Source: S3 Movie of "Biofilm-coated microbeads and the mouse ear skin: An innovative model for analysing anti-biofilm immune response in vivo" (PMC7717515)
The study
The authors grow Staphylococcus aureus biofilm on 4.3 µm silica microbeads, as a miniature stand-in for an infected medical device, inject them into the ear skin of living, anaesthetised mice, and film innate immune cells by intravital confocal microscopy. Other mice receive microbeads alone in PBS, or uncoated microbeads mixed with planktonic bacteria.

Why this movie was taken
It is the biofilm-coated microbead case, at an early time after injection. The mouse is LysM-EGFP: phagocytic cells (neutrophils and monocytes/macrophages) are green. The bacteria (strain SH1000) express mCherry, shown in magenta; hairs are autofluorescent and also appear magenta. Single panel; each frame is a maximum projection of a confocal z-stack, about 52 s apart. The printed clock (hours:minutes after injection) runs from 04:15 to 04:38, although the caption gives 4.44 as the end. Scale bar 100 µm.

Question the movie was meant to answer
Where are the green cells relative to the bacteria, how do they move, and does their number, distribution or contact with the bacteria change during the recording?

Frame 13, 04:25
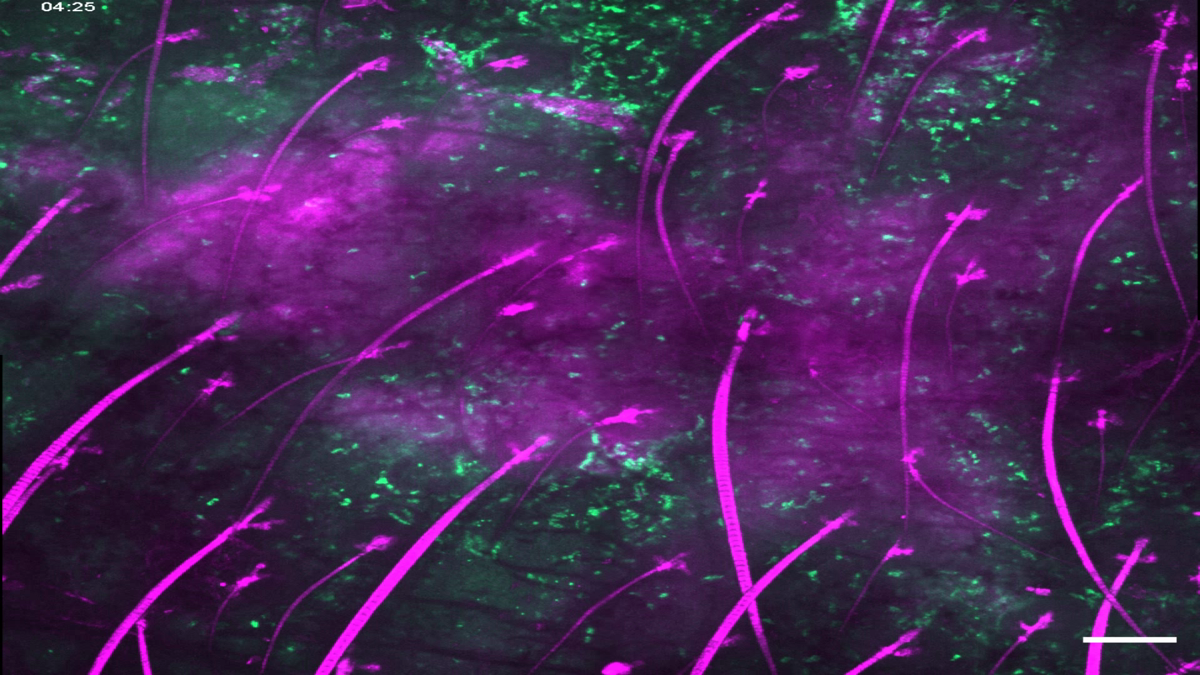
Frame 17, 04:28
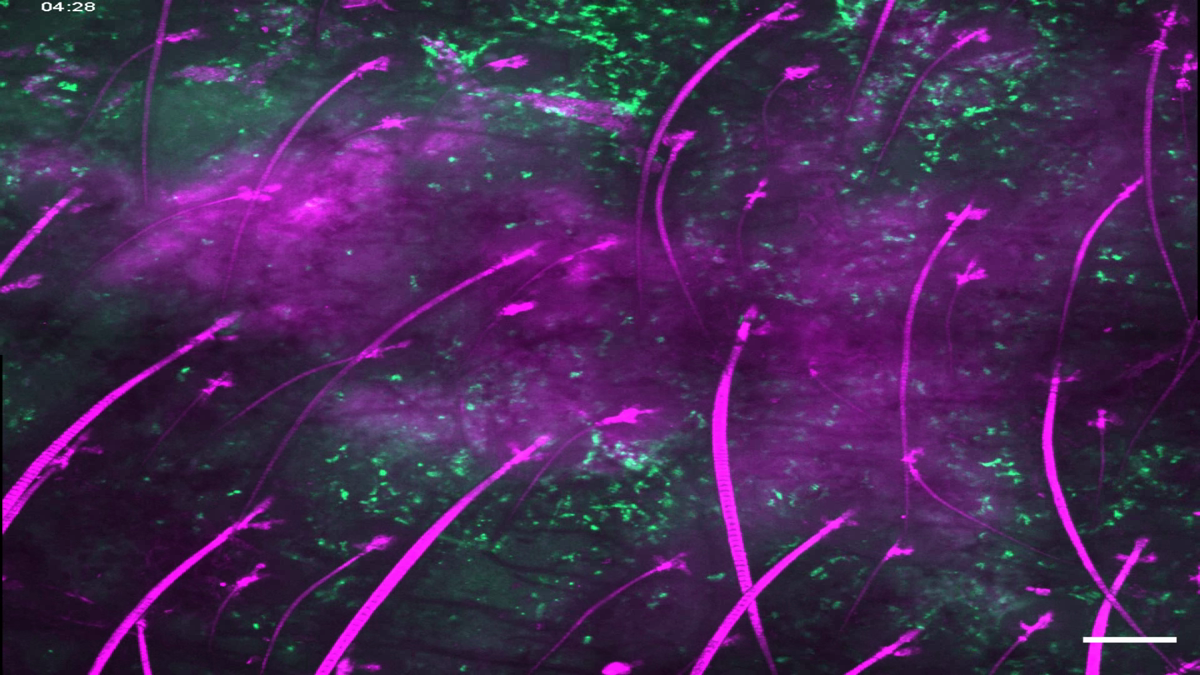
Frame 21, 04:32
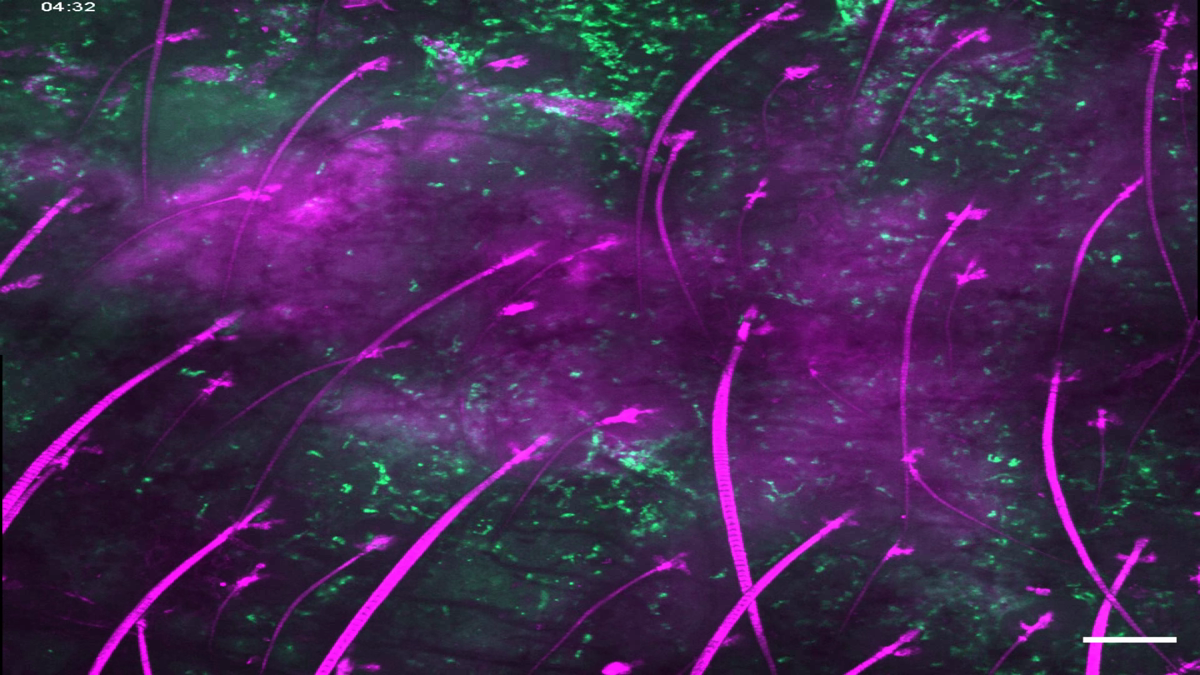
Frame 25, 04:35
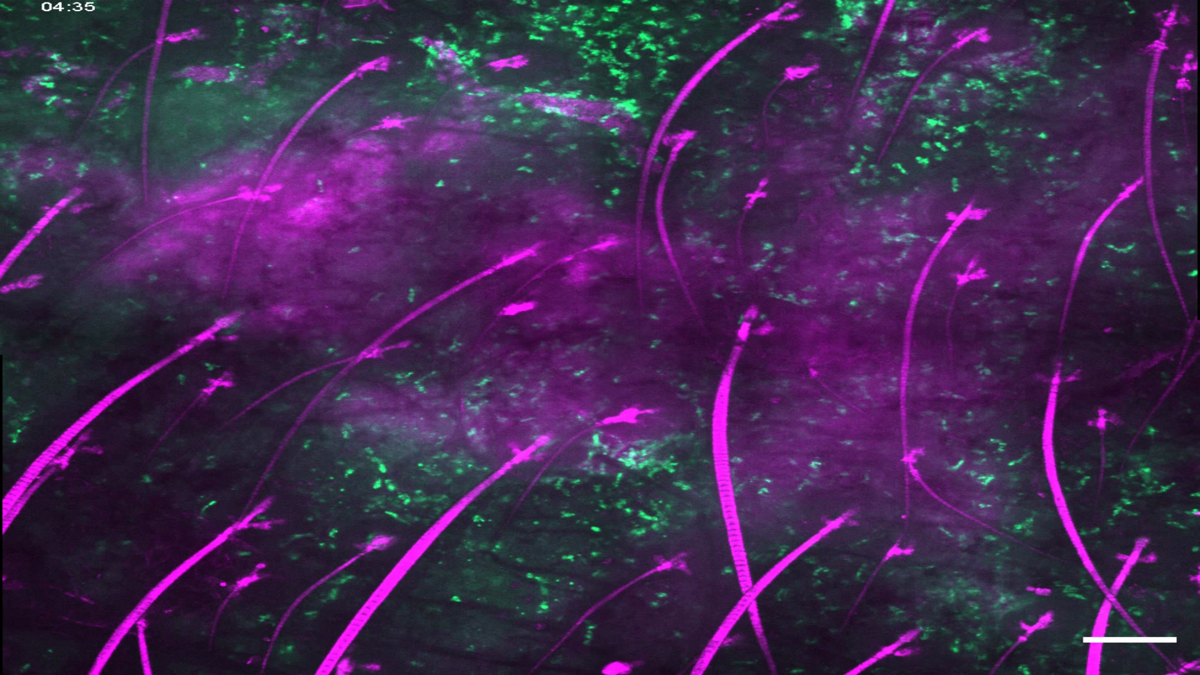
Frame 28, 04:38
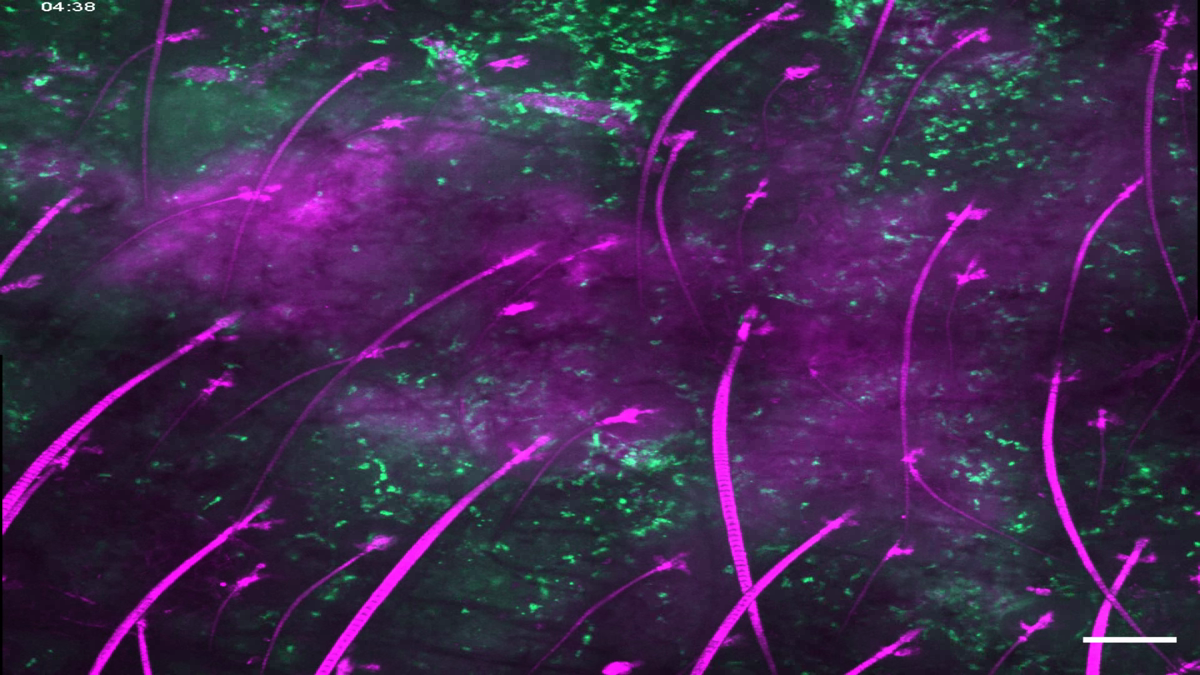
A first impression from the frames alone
Phagocyte signals reappear at one border point and along one inward path, suggesting a preferred entry route into dense biofilm. Seen: EGFP signals occupy nearly the same border position at about frames 11, 15-16 and 26-28. One cell is followed inward from about frame 18 to 28. The isolated spot inside the border at frame 10 lies close to where that later cell passes at frames 20-21, so the path may have been used before. Few cells overlie the rest of this mass. Inference: a matrix gap, a collagen or follicle-associated tissue track, a local attractant, or a trail left by an earlier cell could channel entry. One cell shuttling back and forth is also possible before frame 18, because the spots are not linked in every frame. If real, biofilm exclusion would be a barrier with discrete doors rather than a uniform one.

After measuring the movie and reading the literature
Immune cells reuse a path into bacterial mass
Within about 15 minutes, immune-cell signals appeared three times at the same spot on the edge of one bacterial mass and one cell retraced earlier positions inward, but only two cells are certain and path reuse was just as common in a movie without bacteria, so ordinary tissue structure is more likely than a door in the biofilm.

Two tests the idea needs could not be run: depth, because the movie is a projection, and a stain for collagen, vessel or matrix. The cause is therefore untested.

What is seen is clear. One point on the upper border of the brightest bacterial mass lights up in three separate episodes (frames 11-12, 14-16, 25-28) and returns to baseline between them. Drift is under a pixel. From frame 17 one cell is followed about 49 µm toward the core, stopping about 20 µm short of it. All six earlier spot positions tested lie within 3 px of that later track, where displaced copies miss by about 10 px. That test was made after seeing the pattern, and the spots may be one cell.

The count of cells is small. Before frame 18 the spots never coexist, so one shuttling cell is possible, though two steps would be unusually fast. At frames 26-28 two cells are visible together, but the second had not gone inward when the movie ended. Cells outside the mass line up with the same point at frames 7-9 and 20-25, with a dim or missing frame at a hair shaft, so those links are inferred. About 110 µm away a second line carried one cell inward, and another cell began along it without reaching the border.

Is this a door in biofilm? The evidence does not show that. Reuse of sites exceeded shifted tracks 1.8-fold here, 1.9-fold with planktonic bacteria and 2.2-fold with beads alone. This compares one movie per condition at different frame intervals, and includes flicker and crowding; for the most mobile episodes the beads-only excess is weak (17 against 13.4). Two cells in this movie also file along a curve away from the bright core. No dark gap in mCherry marks the path. Border contacts cluster (p 0.008), but at another contour the cluster lies elsewhere. With a stricter gap between visits, the point is not exceptional within the mass.

My reading is an ordinary low-resistance tissue track crossing the rim of the deposit (inference). The source paper reports peripheral cells with difficult access and plots speed and straightness, not routes. The same group reports that few cells penetrate, and a review describes paths of least resistance. What is left as new is one example of a reused line at a biofilm-loaded border, in one mouse. Depth-resolved stacks of several such borders would decide it.

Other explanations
1. One cell shuttling before frame 18, the last arrival being a second cell: about 25%. For: spots at frames 10-16 never coexist. Against: f9 to f10 to f11 needs 51 and 38 µm/min, above the largest per-cell average of about 20 µm/min in Fig 6 (averages, so not decisive). The arrival at frames 25-28 is a different cell from the one inside.
2. Biofilm-specific gap or door: about 10%. For: border contacts cluster, 4 pairs within 10 px against 0.7 expected, p 0.008 (8 contacts, 6 of them on this route but from as few as 2 cells). Against: at a second contour (6 contacts, p 0.026) no contact falls on this route, so the result depends on the contour; red across the path is a smooth slope, 178 to 124, with no trough; reuse is not specific to biofilm.
3. Attractant hot spot or chemical trail: about 10%. Fits sequential use; no reporter, untested.
4. Optical window: cells dim at the hair-shaft line and the border point sits on a static greenish tip (baseline about 20). This may sharpen the reappearance but does not explain the followed inward motion.

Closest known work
Nearest: PMC8435793 (passages opened), same lab and model: cells arrested at the biofilm periphery, "only few cells capable of penetrating". What is left as new: in one movie, repeated use of one border point and one inward line; none in the passages returned.
Nearest for mechanism: PMC9038224 (passages opened), review: neutrophils follow paths of least resistance, pores and channel-like gaps; its abstract also says they do not follow predetermined tissue paths.
PMC6990489 (passages opened): same model, few cells infiltrate; converging tracks were discarded, which could hide this effect.
PMC12140350 (passages opened): pioneer neutrophils open a confined path and trailing cells are faster; microchannels and zebrafish, not biofilm.
PMC7220926 (passages opened): consecutive neutrophils tend to take alternate capillary branches, which speaks against simple following.
PMC13556241 (passages opened): PNAG excludes neutrophils from S. aureus in vivo; no discrete doors in the passages returned.
PMC7593243 (passages opened): neutrophils redirected near implant biofilm; no entry-point analysis in the passages returned.
PMC11971313 (passages opened): neutrophils preferentially cross at hair follicles in dermatitis.

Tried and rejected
Drift and duplicate frames: excluded; red fades (mean 79 to 65), green stable. Static spot alone: rejected, signal rises 40-120 above baseline 20. mCherry trough along the path: none. Three revisits as rare over the whole field: not rare (12-23% of visited pixels at gap 1-2); about the top 4-6% in the mass region; with a stricter gap of 4 only 2 episodes count and about 20% of visited pixels there match it. Biofilm-specific reuse: not found. Border clustering: present at two contours but at different sites.

